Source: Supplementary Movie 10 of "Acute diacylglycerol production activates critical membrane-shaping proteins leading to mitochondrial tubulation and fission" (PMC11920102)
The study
The authors test how the lipid diacylglycerol (DAG) in the outer mitochondrial membrane affects proteins that shape membranes, using live cells and purified proteins on artificial membranes.

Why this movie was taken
It is a cell-free photobleaching test of lipid movement. A flat supported bilayer (80% DOPC, 15% cardiolipin, 5% DAG) carries tubules coated with the purified N-BAR domain of endophilin B1 (EndoB1 N-BAR-mEGFP). Left: the fluorescent membrane lipid TR-DHPE, grayscale with inverted contrast, so darker means more lipid signal. Right: EndoB1 N-BAR-mEGFP in green, same field. The lipid probe was bleached with bright light in the region above the gray line, before or at the start of the movie. Widefield microscopy; each panel is 23.8 µm wide; 10 s between frames, 100 frames played at 10 per second; no running clock. The movie's caption and labels mention no Drp1, although the general methods describe bleaching with Drp1 and GTP present.

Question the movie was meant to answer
How does the lipid signal in the tubules and in the surrounding flat bilayer behave over time after bleaching?

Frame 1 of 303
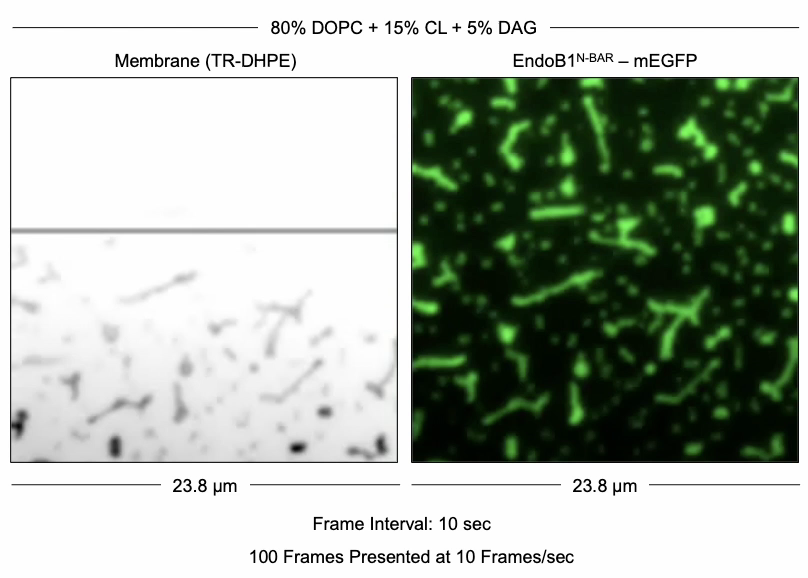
The system is a minimal mitochondrial-type membrane: a fluid flat bilayer of DOPC, cardiolipin and DAG, from which the N-BAR domain of endophilin B1 has built tubules. From other work, endophilin B1 binds cardiolipin-containing membranes through its basic concave face and amphipathic helices and assembles into scaffolds around tubules (PMC11799418). DAG, with its small headgroup, probably eases this by loosening headgroup packing. Here EndoB1 is concentrated on rods, branched tubules and small puncta, with little on the flat membrane between them.

Bleaching destroys the TR-DHPE dye but leaves the lipids in place, so returning signal would report exchange with unbleached membrane. Tubules that share a continuous bilayer with the flat sheet should refill as lipids diffuse in; severed tubules, or ones whose protein coat blocks lipid flow, should stay depleted.

At present almost no TR-DHPE shows above the line, although the display cuts off weak signal, so some label may remain. EndoB1 still marks tubules there, so the structures survive and mainly their lipid label is lost. Below the line, tubules stand out from the bilayer because they stack more membrane per area. Lipid signal weakens toward the line in both tubules and sheet, from early diffusive mixing, spread of bleaching light, or both.

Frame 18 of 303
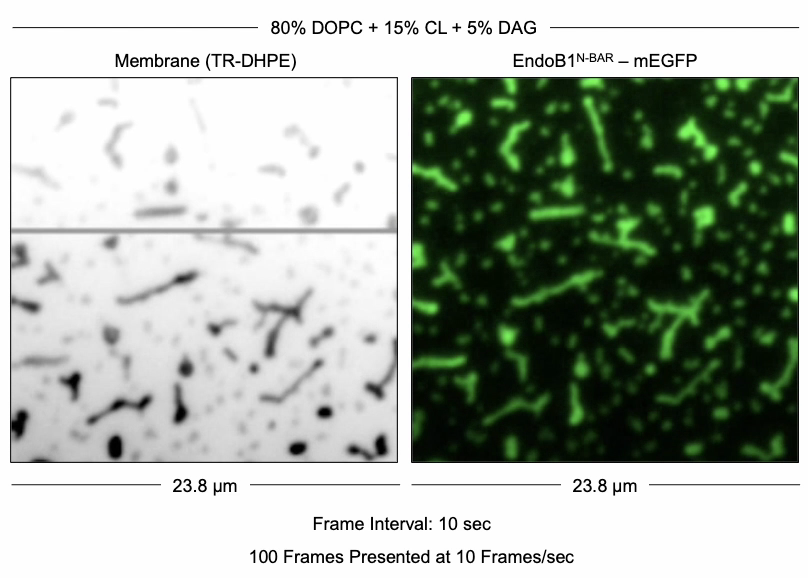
Unbleached TR-DHPE is flowing through the fluid bilayer into the bleached side and entering the tubules there, within about a minute if the frames are converted at 10 s each. Recovery is spatially ordered: the rod next to the boundary regains signal first, within 10 to 30 s, then tubules farther away, which remain paler. Below the line, the sheet and partly depleted tubules also gain signal, so early diffusive mixing probably does not explain all of the initial depletion there; bleaching light likely spread past the line.

Because these tubules are mostly separate from one another, their lipid most likely arrives through the flat sheet, so many remain connected to it despite their coat. The sheet above the line still lies below the display threshold, and the tubules show first because they stack more membrane. Dye that recovered on its own would not return in this order. The larger EndoB1 structures barely change, so existing tubules refill rather than new ones forming, while a few small EndoB1 puncta between them have already moved. Refilling is uneven: a rod low on the left is EndoB1-rich but lipid-pale, perhaps through slower exchange or less membrane.

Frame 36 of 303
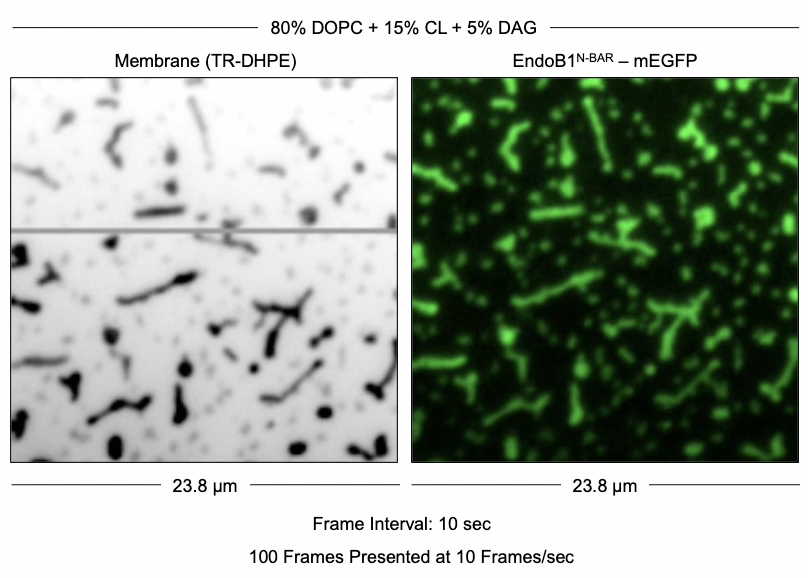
Labelled lipid keeps spreading into the bleached bilayer and into its tubules, roughly one further minute on. The sheet above the line gains a faint TR-DHPE signal, strongest near the boundary, and the rod beside the line has darkened markedly. The long thin tubule far from the line, barely detectable before, now shows along its length. Each gains signal gradually, without sudden jumps, as expected if a refilling sheet feeds tubules that remain connected to it. The rod beside the line darkens along its whole length with no visible front, but it lies parallel to the boundary and meets incoming label all along one side, so this does not show how fast lipid moves inside it.

Distance is not the only influence: the branched tubule that crosses the line stays paler along its lower arm than the rod just above the line, though closer to unbleached membrane. Both have brightened together at a nearly fixed ratio, a little under 0.8, since about half a minute. A blocked arm should fall behind, so less membrane per length is the likelier reason. The larger EndoB1 structures stay in place, so lipids are moving through stable scaffolds.

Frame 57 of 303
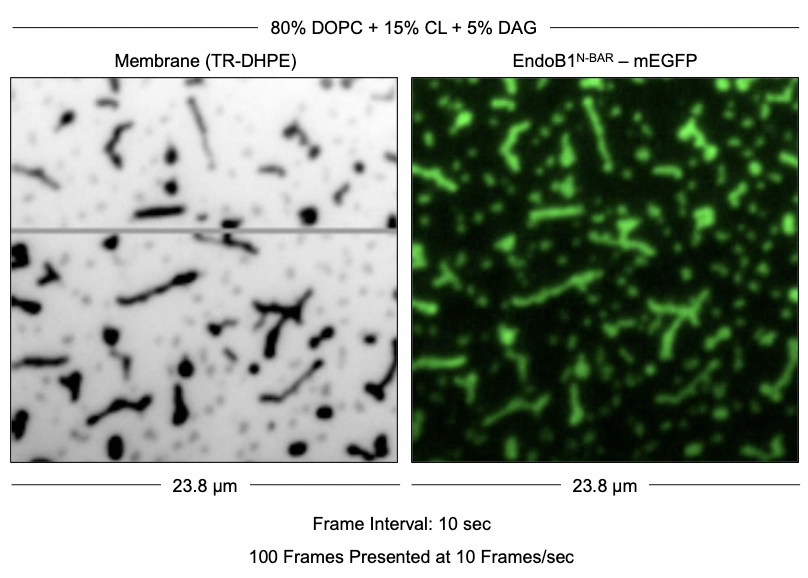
TR-DHPE keeps diffusing from the unbleached reservoir, and over roughly 70 s more the sheet and its tubules on the bleached side continue to refill together. The rod beside the line and nearby compact structures now approach the signal of those below it, although the darkest may sit at the display limit. Farther away, the kinked and long thin tubules darken steadily but stay paler. Recovery still unfinished after about three minutes probably reflects a bleached area extending beyond the field, so label must cross a long distance.

The EndoB1-rich rod low on the left, pale before, has darkened strongly, but by the same factor, about 1.5, as other tubules below the line. It is therefore not catching up on them. A tubule that holds less membrane under a similar coat would behave this way, so low membrane content explains its pallor better than blocked entry, though a delay of under about a minute would be hard to see. The lower arm of the branched tubule likewise gains label at an unchanged ratio to the rod. The larger EndoB1-marked structures stay in place, so lipid exchanges without visible remodelling.

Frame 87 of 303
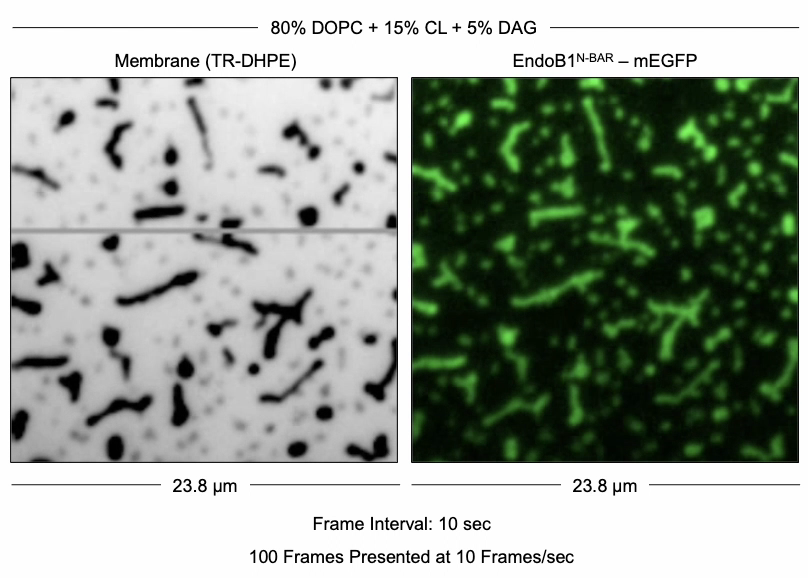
Diffusion keeps bringing labelled lipid across the bilayer, and over roughly 100 s more the sheet above the line darkens clearly, slightly more than the sheet deepest below it, so the TR-DHPE gradient across the field is beginning to flatten. The sheet is still palest farthest from the line, and mixing is far from complete after nearly five minutes. The kinked tubule has darkened strongly but remains paler than the rod beside the boundary. The lower arm of the branched tubule has gained label in step with that rod, as expected for a connected tubule with less membrane per length rather than an isolated one. Many compact structures are too dark on this display to reveal further gain.

The long thin tubule also gains label, yet its half farther from the line is darker than its nearer tip, at about the same ratio as 100 s earlier. A front entering from the near end would give the opposite pattern, so this probably reflects more membrane in the far half, or entry along its length or at its far end. EndoB1 stays on the same large structures throughout, so its coat persists while lipid exchanges.

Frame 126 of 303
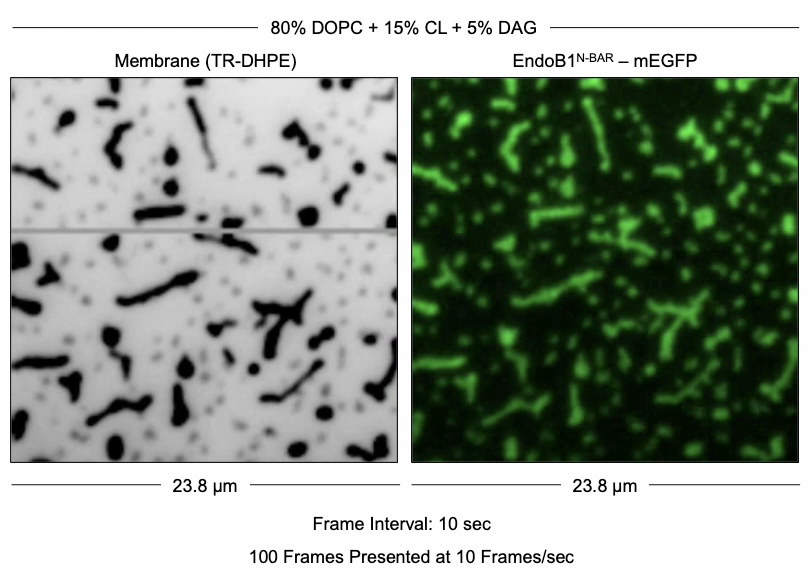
Lipid exchange is slowing but still clearly under way. Over roughly 130 s more, the flat bilayer above the line keeps gaining TR-DHPE, and farthest from the line it gains more than twice as much as the sheet deepest below it. It nevertheless stays palest there, so about seven minutes into the movie a gradient probably still drives net flow across the field. Most tubules, including much of the kinked one, are now close to the display limit and cannot show whether they have reached a plateau.

The long thin tubule remains informative: both parts have gained label, but its near tip keeps about seven tenths of the far half's signal, the same ratio as before, although EndoB1 coats both. Slow entry into the tip would shift that ratio as filling proceeds, so a lasting difference in membrane amount, such as a narrower near half, seems more likely. 

No large tubule visibly grows, breaks or detaches, and EndoB1 stays on it. The coat therefore appears to hold tubule shape while leaving lipids free to exchange with the sheet.

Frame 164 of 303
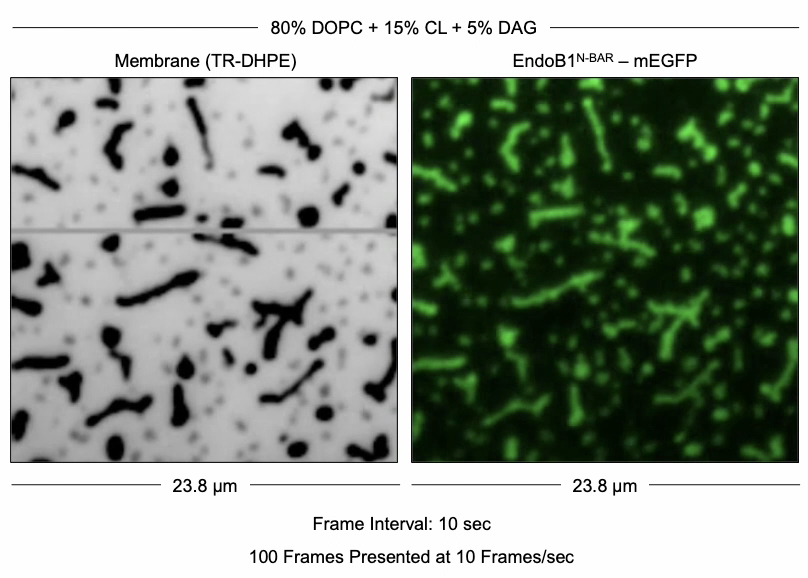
By about nine minutes, label is still entering the bleached side of the bilayer, more slowly than before. Over roughly two more minutes the flat bilayer above the line gains a modest amount of TR-DHPE, about twice the gain deepest below the line, so the gradient keeps flattening and has not vanished. The long thin tubule's near tip gains in proportion to its far half and stays paler despite continuous EndoB1, which again favours less membrane there over incomplete filling. That tip also sways from frame to frame by about a tenth of a micrometre while the rest of the tubule holds still, so it is probably a loosely held, flexible end.

The larger EndoB1-coated tubules keep their shapes and positions. Most small puncta between them also stay put, but a minority, roughly one in ten, shift by more than 0.3 µm between frames a minute apart, visibly in both lipid and EndoB1 signals. The mobile ones are probably small protein-bearing membrane buds or short tubules drifting on the fluid bilayer, while most structures are held by their size or by contact with the support.

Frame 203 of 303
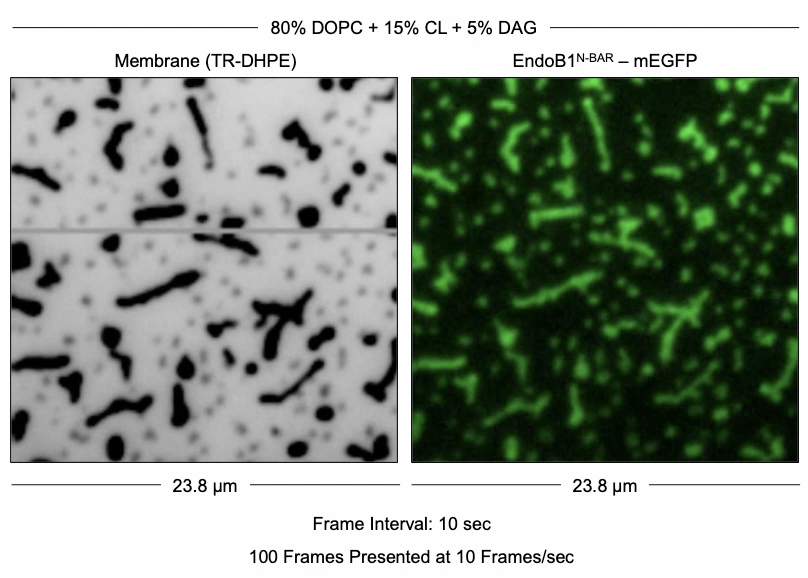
The lipid pool shared by sheet and tubules keeps moving toward even mixing. Over roughly 130 s more, to about eleven minutes, the flat bilayer above the line gains a little more TR-DHPE while the sheet deepest below hardly changes. Across the line itself the sheet is now continuous in signal, but far above the line it remains much paler than far below. Part of that difference may be uneven illumination, and part a remaining gradient fed from beyond the field. Because the sheet is still gaining and no pre-bleach level is shown, the movie does not yet say how much lipid is immobile. Most tubules are too dark on this display to compare.

The long thin tubule's near tip gains label along with the sheet, yet stays paler than its far half. Rising with the sheet while remaining paler fits a connected part with less membrane better than a closed-off one.

Larger EndoB1-coated tubules neither grow, shrink nor break, while some small puncta shift around them. The system therefore looks steady in shape, although its lipids and some of its smallest structures remain mobile.

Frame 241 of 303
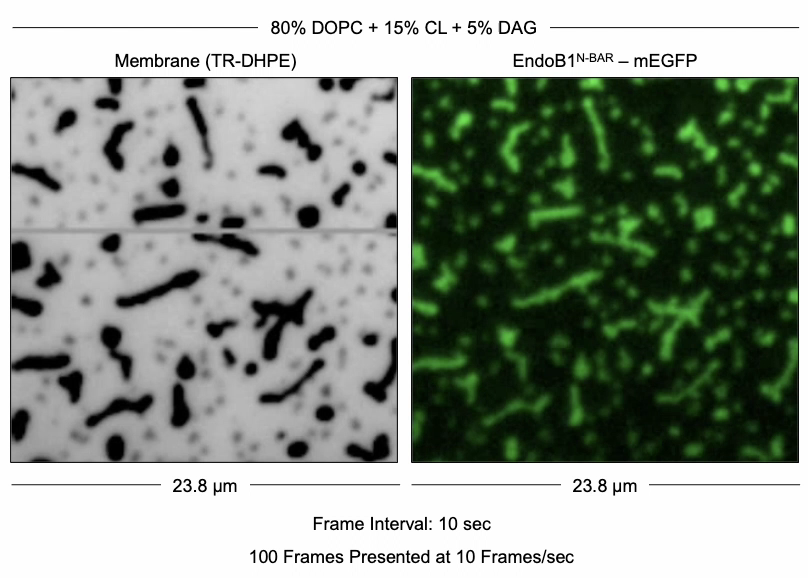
The bilayer and its tubules are approaching, but have not reached, a steady state. Over roughly two more minutes, to about thirteen, TR-DHPE in the flat sheet above the line creeps up further, most where it is palest, while the sheet below gains less. Lipids presumably move both ways between sheet and tubules, and the shrinking gradient leaves only a small net inflow. The long thin tubule's near tip also rises with the sheet and remains paler than its far half, as expected if it simply holds less membrane.

EndoB1 still marks the same large tubules at similar brightness to two minutes ago, though about a sixth dimmer than at the start, while some small puncta keep changing position between them. One limit on my earlier wording about stable scaffolds: a lasting EndoB1 pattern shows that the coat as a whole persists, not that individual proteins stay bound. Only the lipid probe was deliberately bleached, so balanced binding and release of EndoB1 would go unseen.

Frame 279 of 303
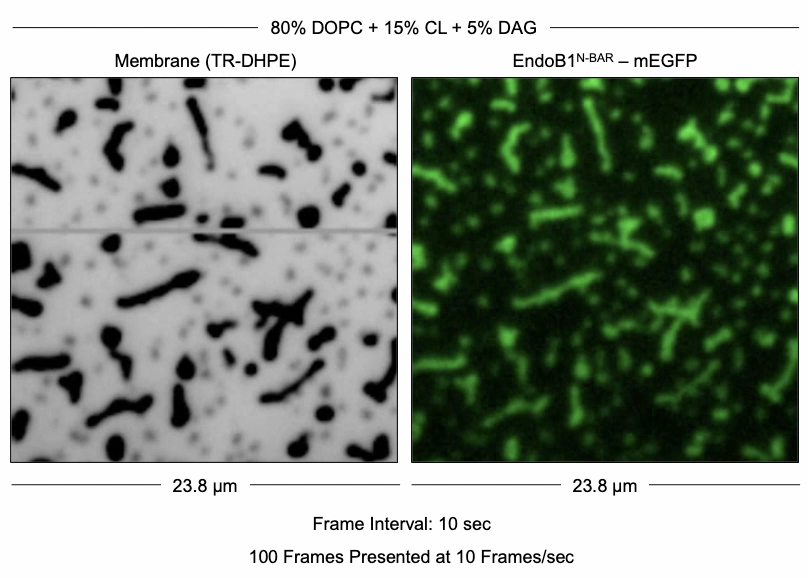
The lipid exchange system is close to steady but still drifting the same way: over roughly two more minutes, to about fifteen, the flat sheet above the line gains a little more TR-DHPE, again most where it is palest, while the sheet deepest below is nearly flat. Either side of the line the signal is closely matched, although the far ends of the field still differ. The lipid signal does not visibly fade, so repeated imaging is probably not removing enough dye to mask the slow gain.

The large EndoB1-coated tubules keep their outlines and branch points, while some small puncta still shift between them, so the lack of change in the large ones does not mean that the whole membrane has become immobile. The long thin tubule's near tip is slightly darker than before but still paler than the far half, best explained by less membrane there.

The branched tubule that crosses the line is now too dark on this display to compare its final level with its neighbours'. Its earlier rise in step with the rod beside it argues against isolation and fits a lower membrane content along its lower arm.

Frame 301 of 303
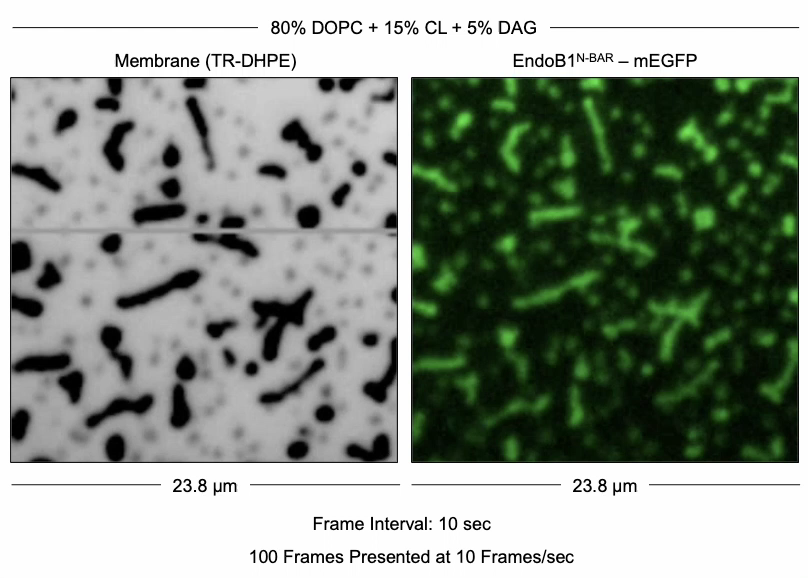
The lipid exchange system ends the movie close to steady state: over roughly 70 s more, to about sixteen and a half minutes, TR-DHPE changes very little in the flat bilayer or in the long thin tubule, whose near tip stays paler. The larger EndoB1-coated tubules keep their shapes, while some small puncta still shift between them, so the membrane remains fluid.

Over the whole movie, the bleached sheet refilled first near the boundary and then with steadily slowing gain. It matches the other side next to the line, but far above the line it was still creeping up late in the movie and remains paler than far below, through a remaining gradient, uneven illumination, or both. No larger EndoB1-marked tubule above the line remains clearly lipid-depleted. These tubules therefore most likely stayed continuous with the sheet, and their N-BAR coat neither severed them nor sealed off lipid flow, though it may have slowed it by less than this movie can show. Tubule recovery cannot be called complete, because most are too dark on this display to compare and no pre-bleach level is shown.

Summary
A fluid bilayer of DOPC, cardiolipin and DAG carries tubules coated with EndoB1 N-BAR. From other work, endophilin B1 binds cardiolipin-containing membranes and forms scaffolds on tubules (PMC11799418). At the start, bleaching has removed nearly all visible TR-DHPE signal above the line and weakened it below, yet EndoB1 still marks the tubules. By about 1 minute, labelled lipid spreads from the less bleached side, and tubules near the boundary refill before most distant ones. By about 3 minutes, most tubules above the line carry label. The sheet above the line keeps gaining at a slowing rate, with a time constant of roughly five to six minutes, and is close to level, at about 90 to 95% of its extrapolated plateau, when the movie ends at about 16.5 minutes.

The larger tubules keep their shapes, while a minority of small puncta shift. EndoB1 on the large tubules dims by about a fifth, while signal between them does not fall and rises in the part farthest below the line. Imaging bleaching, some protein redistribution and display processing are all possible. The coat's pattern persists while lipids exchange beneath it.

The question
After bleaching, TR-DHPE returns to the flat bilayer and its tubules together, fastest near the boundary, until the sheet matches on either side of the line. Frames 1, 18, 36 and 57 show the ordered return, 87 to 203 the slowing gain, and 241 to 301 the approach to a plateau; the sheet far above the line stays paler than far below. No larger EndoB1-marked tubule above the line stays clearly depleted, so most are probably continuous with the sheet, and their coat does not seal off lipid flow. By contrast, tubes pulled from vesicles and scaffolded by the endophilin A2 N-BAR domain showed essentially no lipid recovery in 90 s (PMC5576516).

The movie answers clearly that lipid returns, but only partly how fast and how completely: most tubules become too dark on this display, and no pre-bleach level or uncoated control is shown. It does not test Drp1-driven scission.

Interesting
Some EndoB1-rich tubules stay lipid-pale without falling behind: the lower arm of the branched tubule crossing the line and a rod low on the left brighten in proportion to their neighbours (frames 18 to 57). They probably hold less membrane per length under a similar coat; any delay in entry is under about a minute. I am fairly sure of the proportional rise, less sure of its cause. Bleaching single tubules at several EndoB1 densities, with unsaturated images and electron microscopy, would test this.

The long thin tubule's tip nearer the line keeps about seven tenths of the far half's lipid signal from about 3 minutes onward, despite continuous EndoB1, and it sways by about 0.1 µm while the rest stays still. It is probably a narrower, flexible end, so one coat may support different radii. I am fairly sure of the difference; calibrated lipid-to-protein ratios or super-resolution imaging would test the radius.

A minority of small puncta carrying lipid and EndoB1 change position while most puncta and all large tubules stay put. They may be membrane-attached buds, but detached vesicles are possible and no clear merging was seen. I am confident of the motion only; faster tracking and bleaching single puncta would test attachment.

